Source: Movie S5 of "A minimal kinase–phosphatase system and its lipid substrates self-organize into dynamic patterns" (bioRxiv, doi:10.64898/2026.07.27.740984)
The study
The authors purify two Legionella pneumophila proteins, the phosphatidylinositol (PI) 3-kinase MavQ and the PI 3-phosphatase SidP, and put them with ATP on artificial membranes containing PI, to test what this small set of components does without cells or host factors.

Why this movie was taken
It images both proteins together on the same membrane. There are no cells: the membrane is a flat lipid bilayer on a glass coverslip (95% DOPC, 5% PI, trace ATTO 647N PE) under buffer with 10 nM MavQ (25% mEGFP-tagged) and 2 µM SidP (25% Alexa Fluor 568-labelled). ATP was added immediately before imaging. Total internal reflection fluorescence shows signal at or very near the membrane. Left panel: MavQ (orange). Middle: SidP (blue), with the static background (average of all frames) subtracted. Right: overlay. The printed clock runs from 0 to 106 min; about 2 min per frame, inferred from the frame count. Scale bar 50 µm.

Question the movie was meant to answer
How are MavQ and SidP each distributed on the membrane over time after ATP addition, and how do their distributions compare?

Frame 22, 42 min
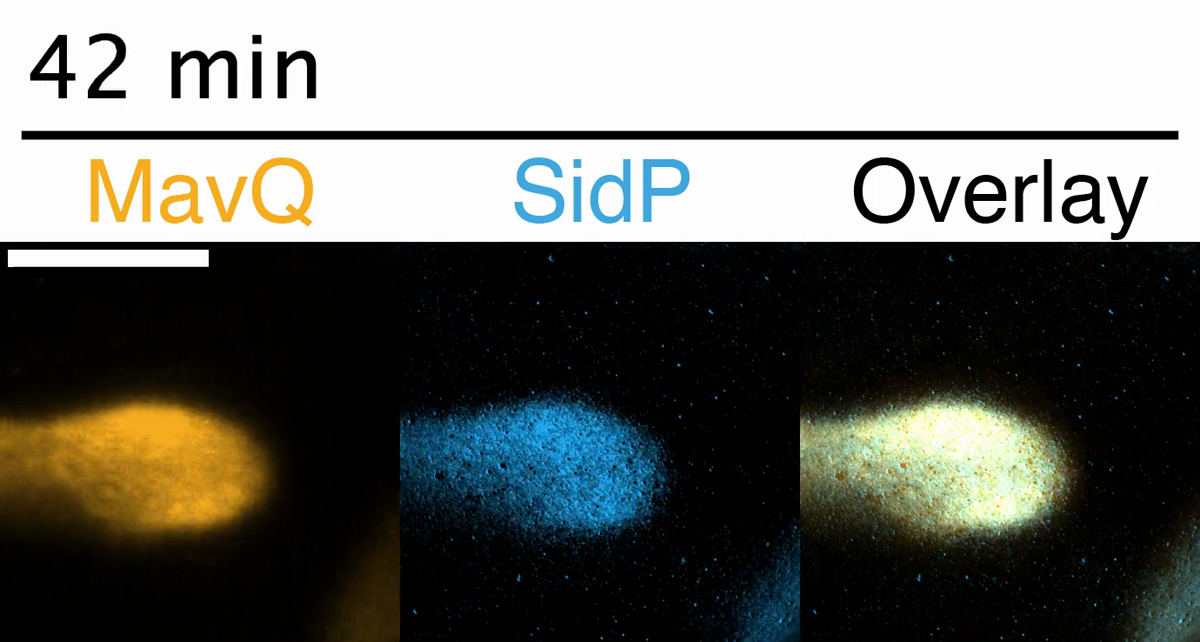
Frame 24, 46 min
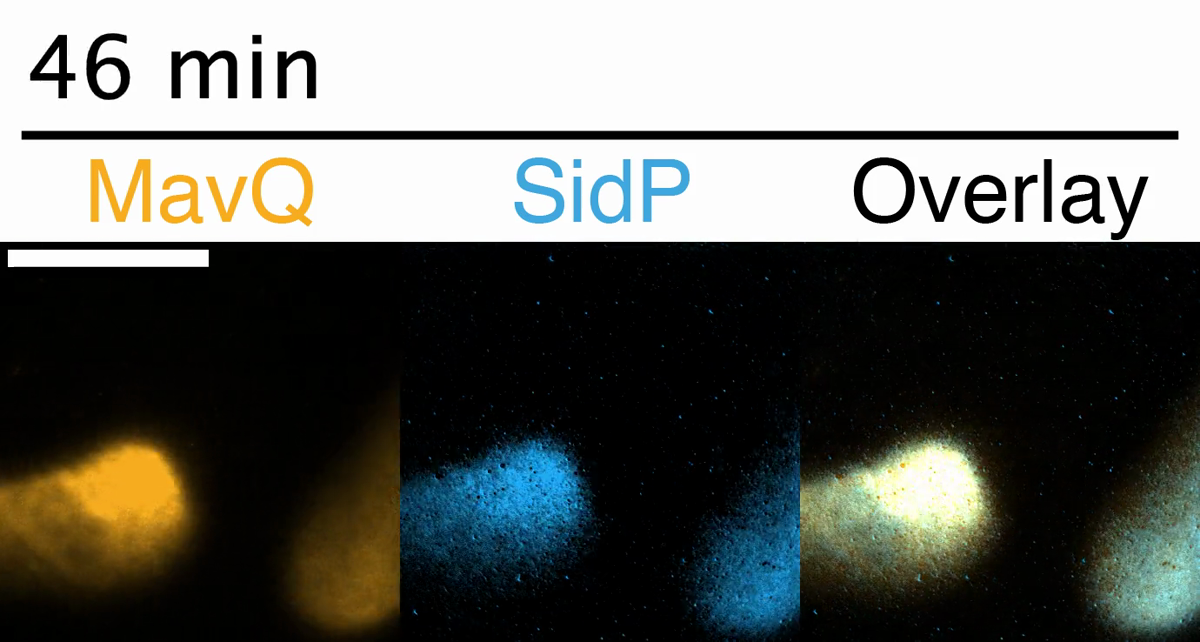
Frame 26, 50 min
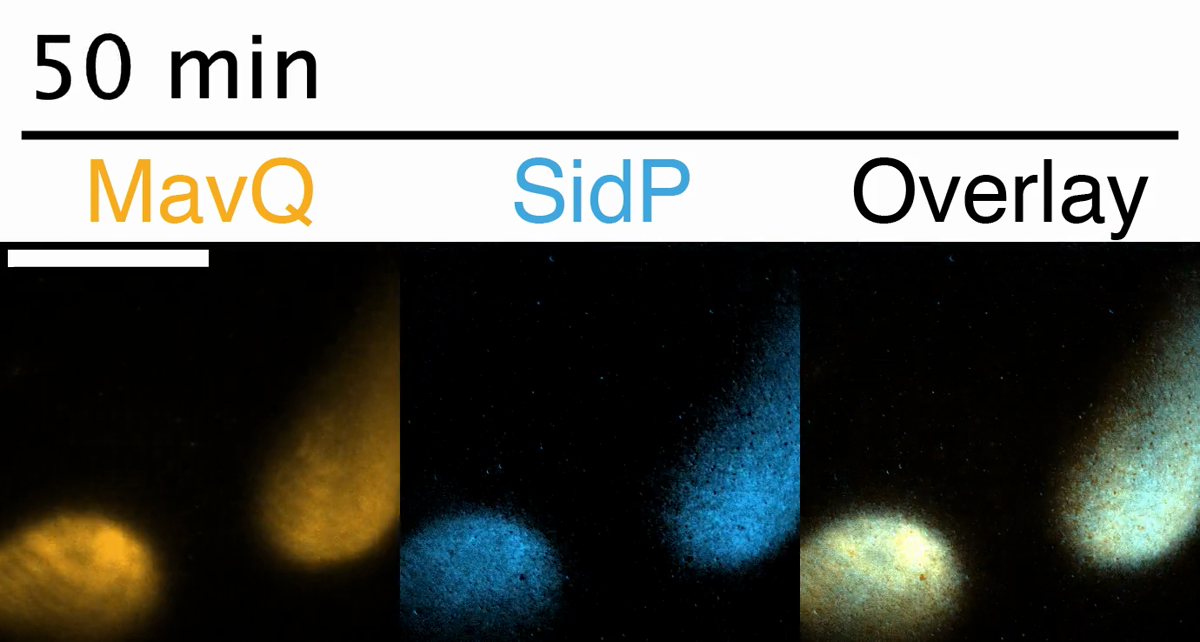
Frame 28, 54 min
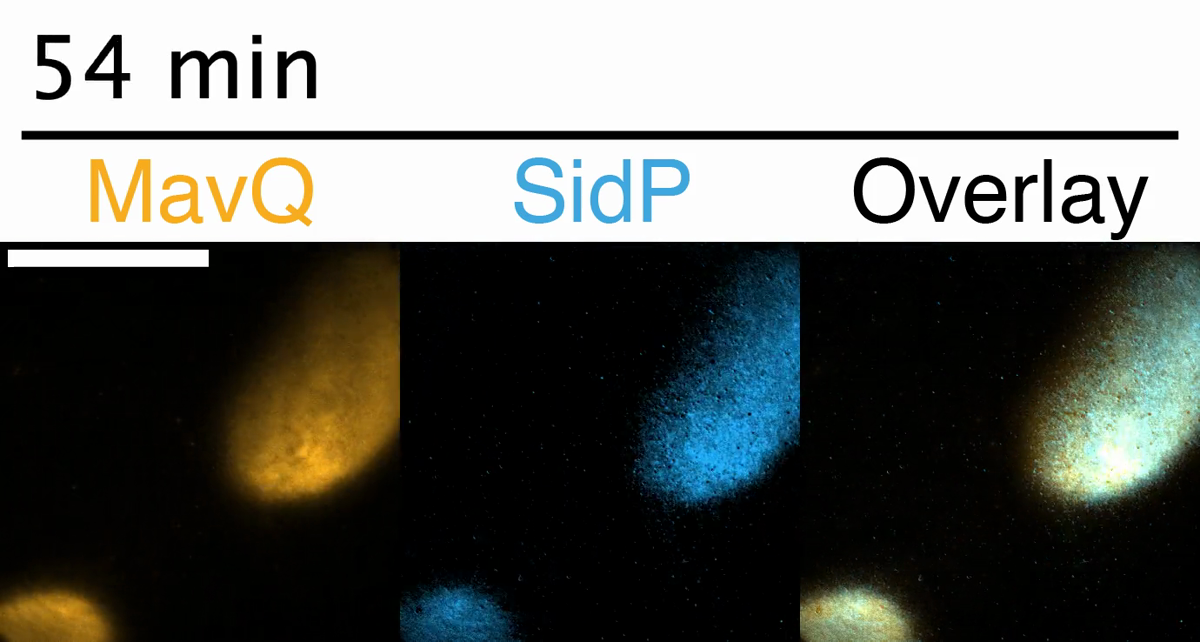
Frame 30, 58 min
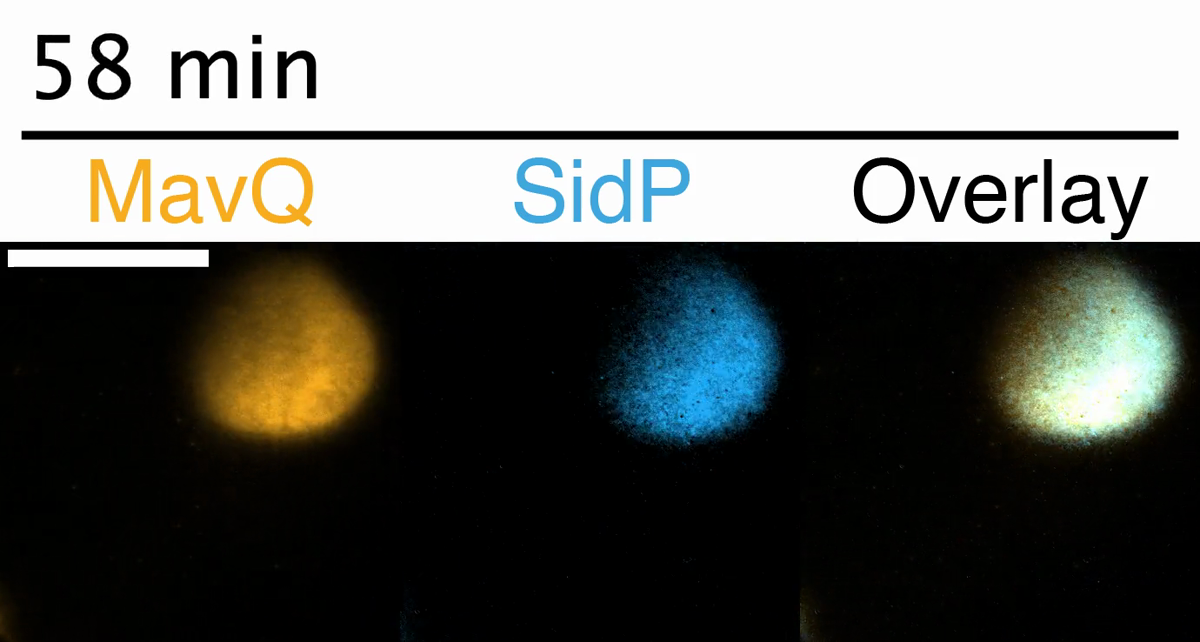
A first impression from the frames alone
Proteins concentrate where a domain shrinks or has a free end, perhaps by recapture from solution. MavQ and SidP brighten while the domain footprint contracts or next to a retreating end: the head condenses into a core at 46 min, foci form near the free end at 54 min and in the club at 86-90 min, and the first collision bar is also dense at 24-26 min. Sometimes two rears converge; sometimes there is no collision. One explanation for both cases is supply from solution. MavQ is only 10 nM, so binding may be limited by bulk diffusion. A tip draws on a larger solution volume than a long straight band and could recapture protein just released from its clearing flanks. This makes the focus a geometric effect of the 3D reservoir, not only local self-recruitment. Against it, the smallest late discs do not brighten, and uneven illumination could add to the effect.

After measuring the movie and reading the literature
Bright patch ends sit at the trailing side
The bright cores at the ends of moving kinase–phosphatase patches are real, but they lie on the trailing side at membrane spots covered longer than average, and no test here specifically supports extra supply from solution.

Two Legionella proteins, the kinase MavQ and the phosphatase SidP, form moving patches on a flat membrane. The first reader saw both become denser where a patch shrinks or ends, and proposed recapture from solution.

What cannot be settled comes first. Flow, chamber height, FRAP and raw data are unavailable, so supply from solution is not directly tested, and no mechanism is shown here.

The dense cores are real in both colours, but uneven light inflates them: the club brightens 68% in raw pixels and 18% after correction. Parts of the fused head are clipped. The cores belong to the trailing side. Rear exceeded front in 40/40 frames here, 77/77 in S12 and 62/62 in S3. The brightest pixels had been covered longer than their domain average in 52/52, 539/553 and 539/555 domain-frames. These are repeated views of three movies, not independent experiments.

A simple reading is that membrane fills after the front arrives and empties when the rear arrives. Sites with different final coverage times fill along similar, not identical, curves, and MavQ without SidP keeps binding for ten minutes (Fig. S2B). Yet residence is not enough. Within single frames, distance from the edge predicts density better in 32/40, 77/77 and 62/62 frames; residence adds to it (S5 R2 0.59 to 0.78). Foci also exceed age-matched sites by roughly 10-25%, partly because the brightest pixels were chosen. Residence and density share a threshold, and dense sites might resist clearing.

Tip recapture has mixed evidence. For it: growth near cleared membrane remains positive after adjustment (0.74, 1.42, 0.43), and S12 patches lose signal more slowly than area. Against it: placebo intervals also give nonzero slopes, fronts are dim, sites with little surrounding coverage are usually dimmer at equal residence, larger patches are brighter, and S3 patches lose signal faster than area. A small contribution remains possible. Lipid enrichment is less likely at 5% PI, where labelled PI is depleted under dense MavQ (Fig. 3C).

The paper's profiles already show the rear-weighted shape (Fig. 1C, 1D, 1F; Fig. 3B). Bright ends are visible in Fig. S4A and S6, but the text discusses neither ends nor contraction. Min waves share the sharp rear drop (PMC3854456), and bulk gradients matter there (PMC8175580).

Verdict: a real pattern, partly inflated by illumination, and mainly the known trailing-edge asymmetry. The tip-recapture explanation is not supported, though not excluded as a minor effect.

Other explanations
A. Recapture from solution with a geometric advantage for tips (first reader). FOR: 10 nM supply could be limiting; interior growth correlates with nearby release after adjustment (slope 0.74 S5, 1.42 S12, 0.43 S3; still 0.54, 1.18, 0.26 with neighbour density); S12 closed patches lose signal more slowly than area (0.92 vs 0.84, n=15; 0.81 vs 0.74, n=5) and gain p95 by 12-15%; in S5 at 12 min dwell, low-coverage sites are brighter (290 vs 233). AGAINST: placebo intervals also give nonzero slopes (-2.12 to +0.51), and a slope above 1 is implausible as recapture; fronts, which should also gain, are dim; at equal dwell low-coverage sites are dimmer in 4 of 5 S5 bins, 9 of 9 S12 bins and 6 of 9 S3 bins (one further S3 comparison near 204); larger closed patches are brighter (rho +0.33 S12, +0.58 S3); S3 shrinking patches lose signal faster than area (0.80 vs 0.84, n=9; 0.56 vs 0.64, n=8). Injected 50% recapture raised the slope by 0.33-0.47, so the test is sensitive but not specific. Main cause 0.08; minor contributor 0.3.
B. Illumination: explains most of the raw club brightening (68% raw, 18% ff) but not rear polarity. Sole cause 0.05.
C. Lateral transport of lipid or protein: needed in the authors' model, and substrate lipid tracks MavQ at 1% PI (Fig. 3F); at 5% PI, this movie's composition, labelled PI is depleted under dense MavQ (Fig. 3C), which speaks against lipid enrichment as cause. 0.12.
D. Local self-recruitment or an edge effect on density, suggested by the strength of edge distance (part is blur): not separable from residence; overlaps the best explanation. 0.10 as a distinct cause.

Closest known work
Nearest opened: the source preprint itself (PMC13483921, read by DOI): rear-weighted profiles; it does not analyse ends, contraction or residence. 
PMC3854456 (opened): Min waves in which MinD rises at the front, saturates and drops sharply at the rear, with released protein rebinding at the leading edge; same profile, other proteins, no end foci.
PMC8175580 (opened): vertical bulk gradients shape Min patterns; supports a reservoir role in general, not tip brightening.
PMC9883515 (not opened, abstract only): bulk flow directs Min waves.
Left as new: the count that MavQ foci lie in longer-covered, rear-side membrane in three movies.

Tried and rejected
Residence time alone as the explanation: rejected, edge distance predicts better in most frames. Rear density against boundary shape in S5: convex to straight (fraction 0.40-0.50) 212, concave 176, strongly convex 173 (n=22); no clean tip rule, and the within-frame contrast had too few points. First domain table counted the scale bar as a domain; redone without those rows. Unadjusted release-growth correlation was negative (-0.46, -0.19, -0.31), adjusted positive, then non-specific in placebo intervals. Literature searches found no closer end-specific case.

